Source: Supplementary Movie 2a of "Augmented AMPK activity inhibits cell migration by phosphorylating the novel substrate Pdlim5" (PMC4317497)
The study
The authors work with a mouse vascular smooth muscle cell line (from the thoracic aorta of a p53-knockout mouse) and ask whether the actin-associated protein Pdlim5, and the state of one of its residues, Ser177, has a role in cell migration. They deplete the cells' own Pdlim5 with siRNA and put back, by adenovirus, an EGFP-tagged version: wild type, S177A (cannot be phosphorylated there) or S177D (mimics phosphorylation).

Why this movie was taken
It is the wild-type member of a set of three single-cell migration movies (a, wild type; b, S177A; c, S177D). Cells are sparse on a collagen-coated glass dish, with no AMPK activator added. Filming began 5 h after plating. Single panel, differential interference contrast (DIC) only: grey relief shows cell shape, and the EGFP is not shown. One image every 5 min for 4 h in an incubator microscope. No clock or scale bar is visible in the two frames supplied; the pixel size is not given.

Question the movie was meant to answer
How do individual cells carrying wild-type Pdlim5 behave over 4 h, as a comparison for the two mutants?

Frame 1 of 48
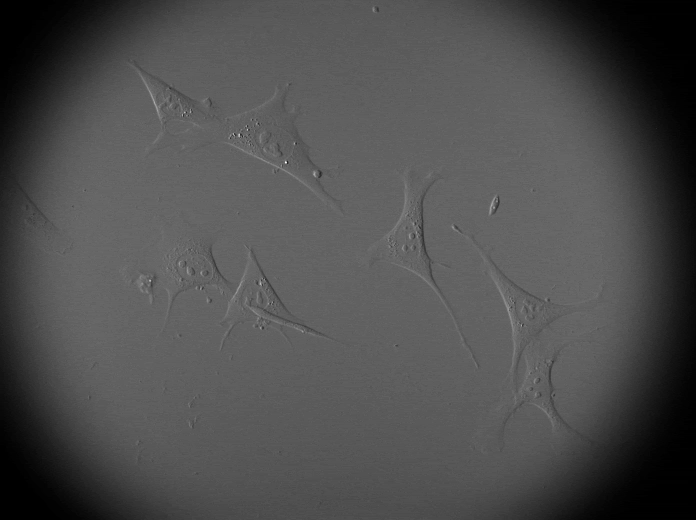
These vascular smooth muscle cells, about eight of them and sparse enough to move mostly as individuals, crawl on collagen by a cycle known from other work. Branched actin pushes out a thin lamellipodium, integrin adhesions grip the matrix, actomyosin stress fibres pull, and the rear lets go. Pdlim5, a PDZ-LIM protein, binds α-actinin and sits on actin bundles, so it could influence the balance between protrusion and contraction. Here the siRNA-depleted cells carry wild-type Pdlim5, whose Ser177 can still be phosphorylated, giving the baseline for the S177A and S177D mutants. DIC shows shape only, so neither Pdlim5 nor its phosphorylation state can be read.

Five hours after plating, the cells are attached and well spread. Most are drawn into spindles, triangles or several-armed shapes, with smooth concave edges between anchored tips, as expected of a cortex under tension. Flat nuclei with prominent nucleoli lie in the thicker cell bodies among vesicles. The central cell looks polarised, with a broad, forked end opposite a long, thin tail, probably its front and rear. The multi-armed pair near it overlap, so contact may influence their steering. Direction and speed cannot be judged from one frame.

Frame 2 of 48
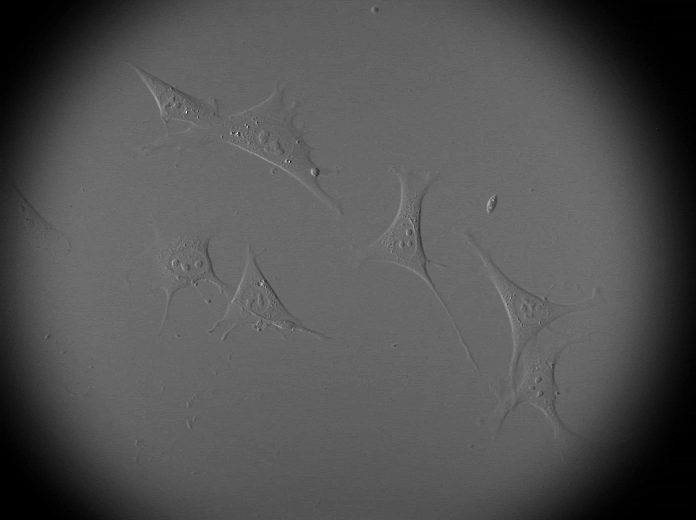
Over these five minutes the cells remodel their arms more than they travel, with some adhesions letting go while other edges spread. In the overlapping pair beside the central cell, the upper cell's long free arm keeps its length, but its compact knobbed tip flattens into a faint thin sheet while its nucleus stays nearly in place, as expected if a collapsed tip re-adheres and branched actin spreads it. The lower cell instead pulls in the thin fan at the end of one arm, leaving a narrower process. Actomyosin tension breaking weak integrin attachments would explain that loss, though reduced actin assembly could contribute. In the lower-left pair, a long process lying across the triangular cell, probably the rounded cell's tail, also draws back at its free end.

The central cell spreads its forked end and a thin side lamella, and its nucleus shifts slightly toward the fork, while the tail tip stays anchored. This supports the front-rear reading, with stretching before release, but one interval cannot establish persistent migration. Protrusion and retraction thus coexist in wild-type Pdlim5 cells; Pdlim5's part in either cannot be read here.

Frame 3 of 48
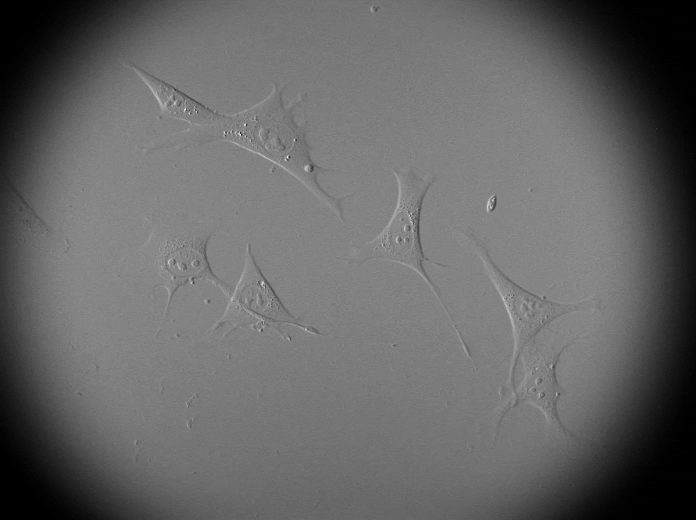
The central cell now starts to draw material out of its tail before that tail lets go. A swelling forms just short of the end, while a fine thread still reaches the original tip, so cytoplasm is probably being withdrawn along an anchored process rather than the rear adhesions releasing. The nucleus shifts a little further toward the forked end and the thin side lamella reaches further out, so traction from the front and actomyosin contraction probably drive both movements. Because the side lamella grows while the fork barely advances, the cell may be choosing between two fronts.

In the lower-left pair, the process crossing the triangular cell can be followed back to the rounded cell and shortens to a thickened tip, as expected when contraction gathers cytoplasm behind a released adhesion. The rounded cell is thus probably retracting a tail that lies over or under its neighbour. In the upper-left pair, the smaller cell draws its side into a straight, taut edge toward its neighbour, whose spiky margin keeps reshaping. Nuclei move little, so turnover of protrusions still outpaces travel in these wild-type Pdlim5 cells.

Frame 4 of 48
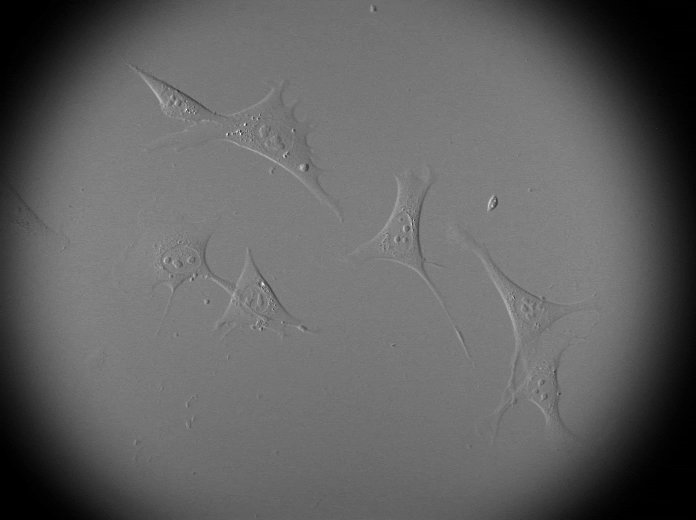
The upper cell of the right-hand pair is building a new leading edge. The end of its long arm toward the central cell widens into a thin, ragged fan and gains ground. Branched actin growing against the membrane probably drives this, with new integrin contacts holding the gain. Its nucleus barely moves, so the cell is stretching rather than travelling.

Retraction continues at other tips. The rounded cell's probable tail is drawn further back across the triangular cell, its swollen end moving inward ahead of a fine strand, as expected when contraction pulls cytoplasm back faster than the last adhesions release. In the central cell's tail, the swelling now sits nearer the body, but a thin thread still reaches the earlier tip. Cytoplasm is therefore withdrawing along a tail that remains anchored, without clear adhesion release.

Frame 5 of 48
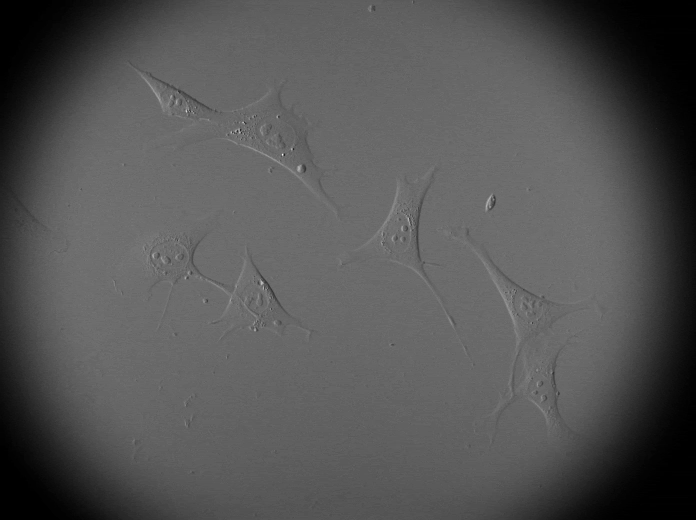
The rounded cell of the lower-left pair now moves its body, the clearest nuclear displacement so far. Its nucleus and surrounding vesicles shift away from the triangular neighbour, the concave rear edge follows, and its tail stretches between the two cells while the tail's swollen far end is drawn further in across the triangular cell. The triangular cell's nucleus stays nearly in place, so the rounded cell is doing the travelling. Traction from a thin lamella on its far side, with contraction behind the nucleus, probably drives this. Contact repulsion could contribute, but one step cannot show it.

In the central cell, the side lamella extends into a longer arm while the fork's notch deepens and one prong lengthens. The nucleus stays put between these protrusions, so neither front has yet won. The tail swelling slides closer to the body along a thread whose tip holds, supporting cytoplasmic withdrawal ahead of adhesion release. The right-hand upper cell's fan reaches further but becomes narrower and thicker, perhaps by ruffling.

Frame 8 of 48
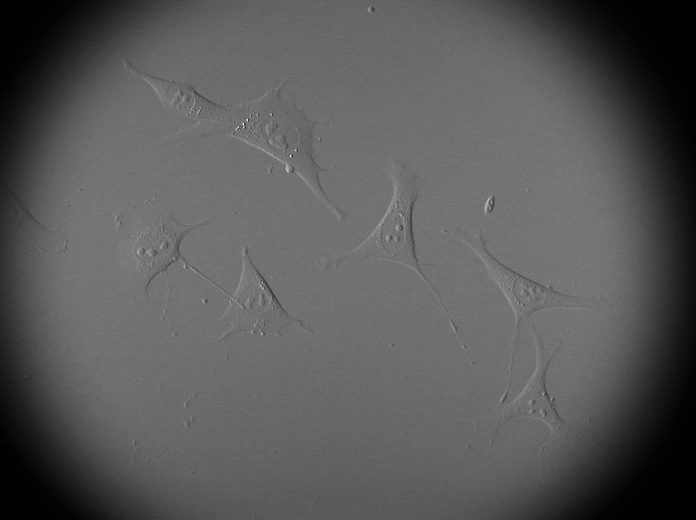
The right-hand pair is pulling apart. The lower cell withdraws its broad overlap with the upper cell mostly within the first five minutes, then narrows the remaining bridge more slowly. A second fine strand still links them, and their nuclei move in opposite directions. Quick adhesion release followed by tension on the remaining links fits this sequence, and contact inhibition of locomotion could add to it.

The rounded cell of the lower-left pair keeps travelling away from its neighbour, its nucleus advancing behind a ragged, ruffling margin as the joining strand lengthens. Repeated displacement in one direction now supports real, persistent migration.

The central cell resolves its fork. One prong retracts while the other spreads into a broad fan, as expected if protrusions compete, but the side arm also lengthens, so two fronts remain. Its tail tip holds and the swelling no longer moves toward the body, so the cytoplasmic withdrawal noted earlier has stalled. The nucleus barely moves, probably because opposing tractions balance.

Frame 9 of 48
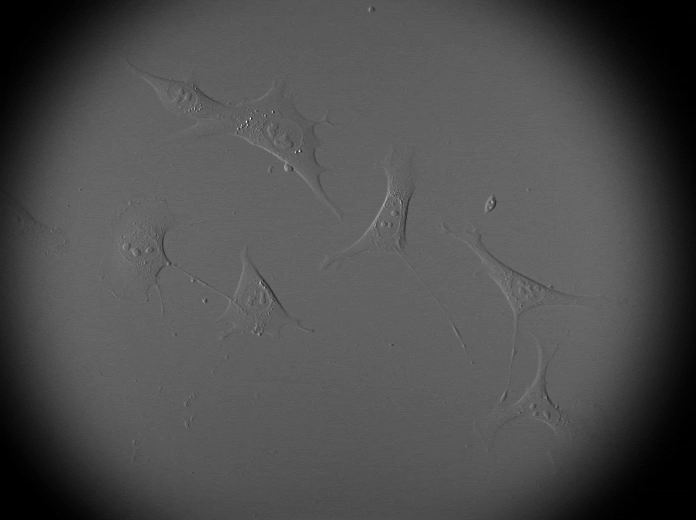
The central cell now moves its body, ending the stalemate between its fronts. Its nucleus advances mainly toward the broad fan, which gains ground, while the side arm stays extended without clear growth. The thick base of the tail is drawn into the body, leaving a longer bare thread whose swelling and tip hold still. The cell thus translocates before its rear detaches. Traction at the fan plus actomyosin contraction behind the nucleus probably drives this.

The rounded cell makes a similar step away from the triangular cell, spreading a wide, thin lamella ahead of its nucleus and pulling in side processes behind it. Its front-rear polarity is now clear, and the strand to its neighbour lengthens again.

In the right-hand pair, the lower cell's bridge has come off the upper cell's body, leaving a tapered arm with a faint wisp at its end. The upper cell's own fine strand still reaches the lower cell, so separation is incomplete.

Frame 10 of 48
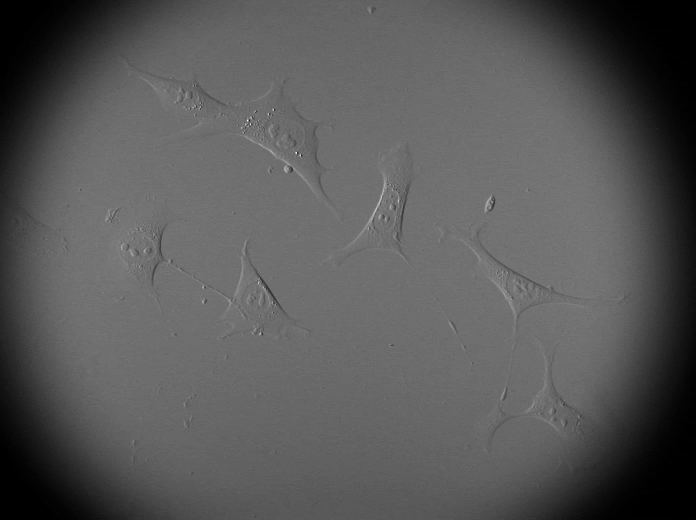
The central cell draws its body further from a tail that is now hardly more than a thread. Its nucleus moves another step toward the fan, and the tail's base shrinks to a short spike at one corner of a smooth, concave rear edge. The thread beyond is at the limit of what DIC can show, with faint traces between the spike and the swelling, while the swelling and tip stay in place on the collagen. The spike points along the line of the old tail, so the rear is probably still tethered. Thinning of the membrane link while rear adhesions hold could end in rupture, but no rupture is shown here.

The lower cell of the right-hand pair shifts its nucleus clearly away from the upper cell, by over half a nuclear diameter, leaving a stretched arm still anchored near the upper cell's strand. This second displacement strengthens the case for directed separation.

The rounded cell pauses instead. Its nucleus holds, part of its front margin folds into a compact ruffle and the thin sheet on one flank withdraws, probably because protrusion there outran adhesion. Its migration is therefore stepwise, with steps and pauses.

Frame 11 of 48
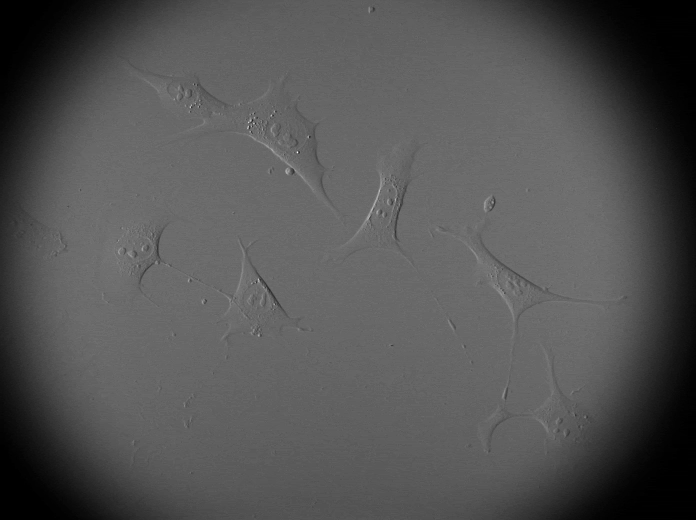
The central cell remains tethered as it advances. Its rear corner is drawn out into a longer spike in line with the stationary swelling, with faint traces of thread between them. The nucleus takes another step toward the fan, which spreads into a thinner sheet. The rear adhesions still hold, but so thin a tether probably offers little resistance to the body's movement.

Both cells of the right-hand pair now move apart. The lower nucleus moves further away, though by less than in the previous interval, and the arms left behind narrow, including the bridge to its anchored side lobe. The upper nucleus shifts toward its long arm, finally following the protrusion built since frame 4. Traction at opposing fronts probably stretches the persisting strand between them.

The rounded cell's nucleus stays nearly still while its rear edge closes in, its trailing process withdraws and its ruffle disappears. Contraction without clear forward gain suggests it is resetting during its pause.

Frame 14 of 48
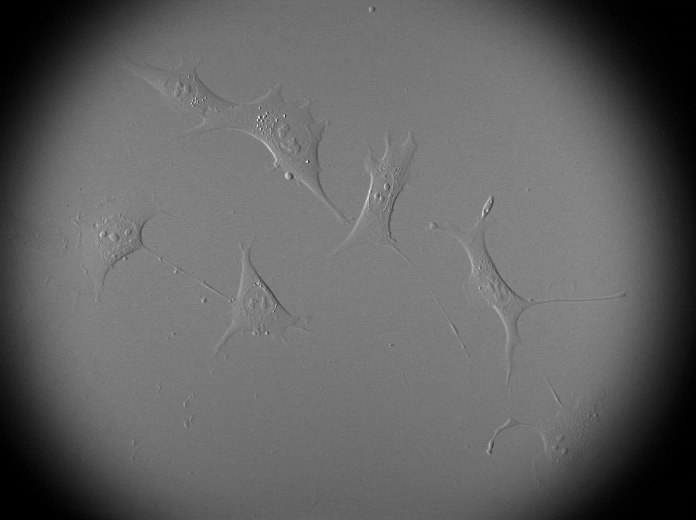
The right-hand pair completes its separation. The swollen end of the upper cell's strand comes away from the lower cell, and the strand then thickens into a short tapered tail whose tip stops short of it. The lower cell's broad side lobe narrows to a curved arm and its upper process shrinks to a spike. Release of the last link followed by contraction and redistribution of cytoplasm probably produces this. The upper cell's nucleus keeps moving toward its long arm, by about half a nuclear diameter, while one tip of that arm reaches a compact body that had lain still on the collagen and begins to deform it.

The rounded cell ends its pause. A ragged margin reappears first, then its nucleus advances over the next two intervals, so the pause looks like a reset; its strand across the triangular cell still holds. The front is nearing another cell, which could soon test its persistence.

The central cell keeps advancing at its earlier pace while its fan breaks into separate prongs, probably as membrane retracts between anchored tips. Its tail thread is continuous, so the rear remains attached. Its side arm narrows beside the extending arm of the larger upper-left cell, but contact cannot be shown to cause this.

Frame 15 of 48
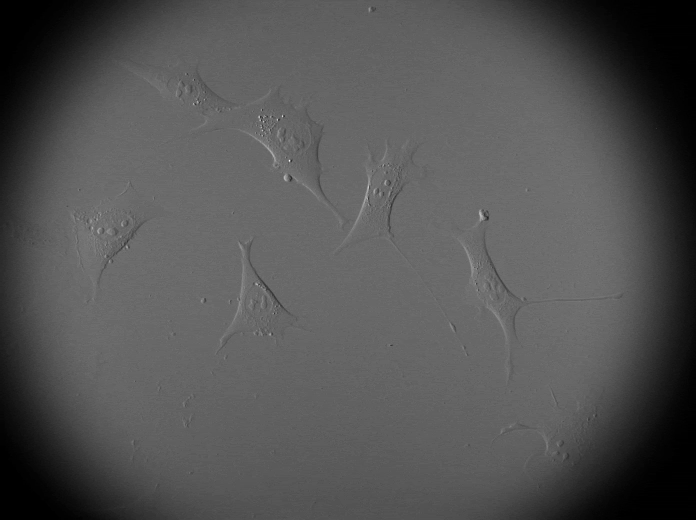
The rounded cell breaks free of the triangular cell, completing the second separation in this field. The long strand and most of its beads vanish within one interval, while the central cell's equally fine thread stays visible, so the loss is probably real. A few beads lie on the rounded cell's rear edge, some of them already there before the break, and others remain beside the triangular cell, as expected if a tense strand ruptured and left fragments. With that point load gone, the rounded cell's rear straightens, its ragged front flank becomes a taut edge, and a thin lamella opens on its upper side. Its nucleus shifts toward that side, continuing a sideways drift begun before the break, so release may favour a turn but did not start it.

The upper right-hand cell takes hold of the compact body it had reached. The body leaves its resting place, moves toward the cell and rounds into a two-lobed knob at the arm's end, so the cell has probably bound it and is pulling on it. The cell's other front tip loses its bulb and thins. The nucleus barely moves, so this is front remodelling rather than travel. The central cell's prongs shorten and become ragged; its tail still holds.

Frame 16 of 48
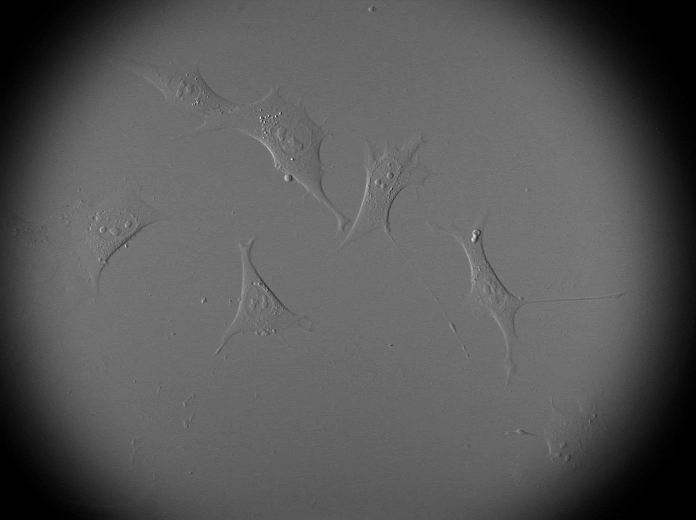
The rounded cell reopens its front, which weakens the suggestion that it was turning. The taut edge on its far side gives way to a broad, ragged, very thin sheet, so branched actin is probably pushing there again. Its nucleus stays nearly still, so protrusion has resumed without travel.

The upper right-hand cell carries the captured body, now a pair of compact round lobes, back along its arm toward the nucleus while a thin sheet and a finer process reach beyond it. Rearward actin flow coupled to the body through membrane receptors probably moves it, as beads attached to the lamellipodium of Swiss 3T3 fibroblasts are carried rearward by actin polymerization [PMC5299216]. Contraction of the arm could contribute.

The central cell's nucleus steps toward its renewed prongs and its side arm shortens, favouring the fan as front. The tail swelling and tip hold, so the body still advances ahead of rear release. The lower right-hand cell's curved arm collapses to a short, thickened remnant, probably through adhesion loss and recoil.

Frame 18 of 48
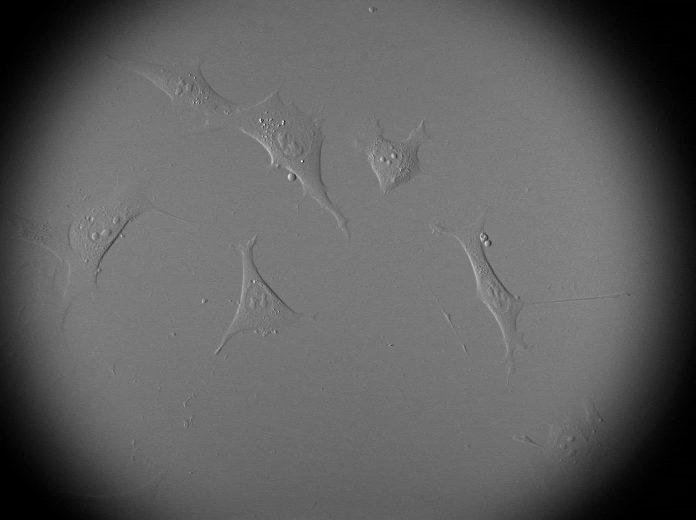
The central cell finally frees its rear, completing the crawling cycle followed since frame 3. The tail gives way first: the thread is lost next to the body, its anchoring spike disappears and the rear edge pulls straight. The old side arm then collapses within the next five minutes, leaving a compact cell with two front prongs and a short, pointed rear, while the nucleus moves forward in both intervals, more in the second. Losing one anchor probably loads the other until its integrin adhesions fail, after which actomyosin recoil carries the body forward. The swelling and outer thread stay on the collagen as a remnant, so this break looks genuine.

The rounded cell's nucleus advances again, its rear tip draws out a fine strand, and its front now meets or overlaps its far neighbour.

The upper right-hand cell carries its captured pair of round bodies only a little further, and they come to rest on the flank of its neck. Their transport has thus slowed after the fast step between frames 15 and 16, as expected if they have left the zone of rapid actin flow for the slower lamella [PMC2535565], though flow itself is not seen.

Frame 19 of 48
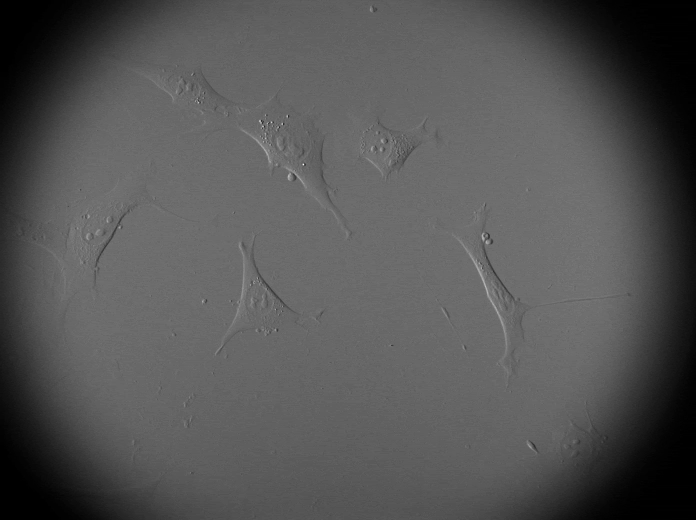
The central cell, freed from its rear, keeps moving forward. Its nucleus advances by a clear step into the base of one front prong, which merges into a rounded body margin with a faint sheet beyond it, while the short, pointed rear follows. The other prong persists, with a thin sheet beyond its tip. Residual actomyosin contraction, with little rear adhesion left to resist it, probably makes this step efficient. The stranded tail stays on the collagen as a short spindle joined by a fine thread to a bead at its end, so the break has left an adherent remnant.

The lower right-hand cell appears to leave the remnant of its curved arm behind as a compact, separate fragment, though a very thin link could be missed.

The upper right-hand cell shifts its protrusion between tips: one front edge thins and the other grows into a ragged fan. Its side process holds, and the captured round bodies stay on the neck, so their transport has stopped.

The rounded cell's nucleus advances slightly despite neighbour contact. The triangular cell extends one corner without moving its nucleus.

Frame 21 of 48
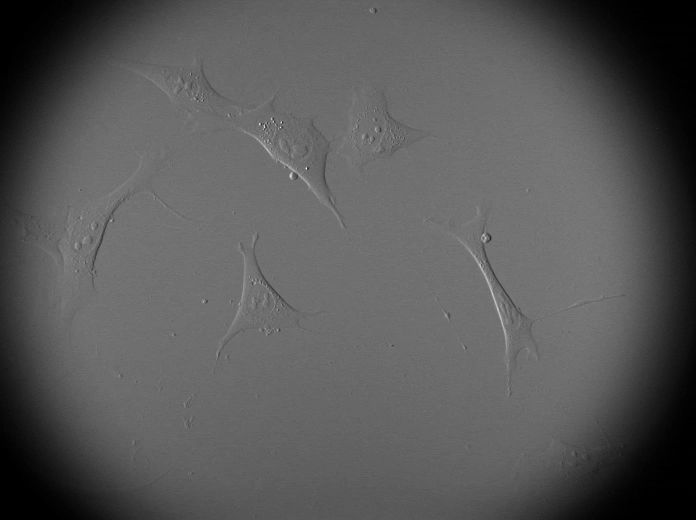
The central cell spreads afresh after its recoil and probably turns. It first widens thin sheets along its upper and left margins, then holds a broad lamella whose edge reaches the larger upper-left cell. Its nucleus shifts toward these sheets, while the remaining prong smooths into a taper and may become a new rear. In other fibroblasts rear release likewise triggers spreading, probably as freed membrane and actin feed new protrusion.

The upper right-hand cell may be reversing. Its former tail end grows a second lobe beside a narrowing spike, and its nucleus moves that way, stretching the opposite arm, which still carries the captured bodies. Cytoplasm gathers far out along its anchored side process.

The lower right-hand cell flattens into a thin sheet as its nucleus moves away. Its fragment vanishes within five minutes, by detachment or reabsorption. The rounded cell's nucleus keeps advancing despite contact, drawing out its rear strand.

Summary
Crawling smooth muscle cells protrude with branched actin, grip collagen through integrins, pull with actomyosin and release their rear; this machinery is known from other work, since DIC shows only shape. The notes cover 0 to 100 min; frames 22 to 48 were then checked more briefly. For the first 15 min the cells remodelled arms more than they moved, and the rounded cell drew in a tail lying across the triangular cell. From 20 min it travelled in steps and pauses, and the last strand of that tail was lost at 70 min. The right-hand pair pulled apart from 25 min and separated by about 60 min. The central cell held two competing fronts until about 40 min, advanced while its tail stayed anchored, freed its rear between 80 and 85 min, then respread and turned. The upper right-hand cell caught a loose body, carried it rearward, moved toward its former tail, and later reversed again. The larger upper-left cell rounded up by 110 min and divided at about 130 min; the rounded cell divided at about 210 min. The triangular cell reshaped but moved little.

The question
Largely. Individual wild-type Pdlim5 cells make competing protrusions, settle on a front, move the body and retract their tails, with marked variation between cells. By 100 min the central, rounded and lower right-hand cells had moved roughly two to four nuclear diameters. By 4 h the central and upper right-hand cells lay about five to six from their starts, the triangular cell about one and a half. Frames 5 to 9 show directed movement beginning, frames 5 to 14 pair separation, frames 9 to 18 delayed rear release, and frames 19 to 21 respreading. Long-lived tails did not prevent travel. Two cells divided, which interrupts migration and should be excluded from speeds. The movie alone cannot show whether Pdlim5 or Ser177 causes this. In the companion S177D movie, three cells that could be followed ended within about one nuclear diameter of their starts, while several S177A cells travelled two to three; these are single fields with few cells. Later work reports fewer lamellipodia and slower wound closure with S177D than with wild type or S177A [PMC8342753]. Absolute speeds need a pixel size.

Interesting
1. The central cell respread on new sides after its tail broke (frames 18 to 21). Rear release may free membrane and actin, lower tension and reset polarity. I am fairly sure of the sequence but unsure of the cause, with only one cell. Laser-cutting tails while imaging a membrane-tension probe and Rac activity would test it.

2. Stretched tails carried swellings and beads, and a remnant stayed on the collagen. These could be trapped cytoplasm, pearled membrane or migrasomes, which start as swellings on retraction fibres that tetraspanin-4 then stabilises [PMC9950420]. The remnant is clear; its identity is not. Membrane, tetraspanin-4 and integrin labels, with electron microscopy, would distinguish them.

3. The upper right-hand cell pulled a loose body off the collagen and carried it back along its arm (frames 14 to 17), then left it behind late in the movie. Capture is clear; coupling to rearward actin flow is likely but unseen. Coated beads with an actin label, in all three Pdlim5 forms, would report flow directly.

4. Contact outcomes differed: the right-hand pair separated, whereas the rounded cell kept advancing after meeting a neighbour (frames 18 to 21). Contact inhibition may depend on polarity or contact geometry, or this may be chance. My confidence is low. Scoring many collisions, with N-cadherin blockade, would test this.

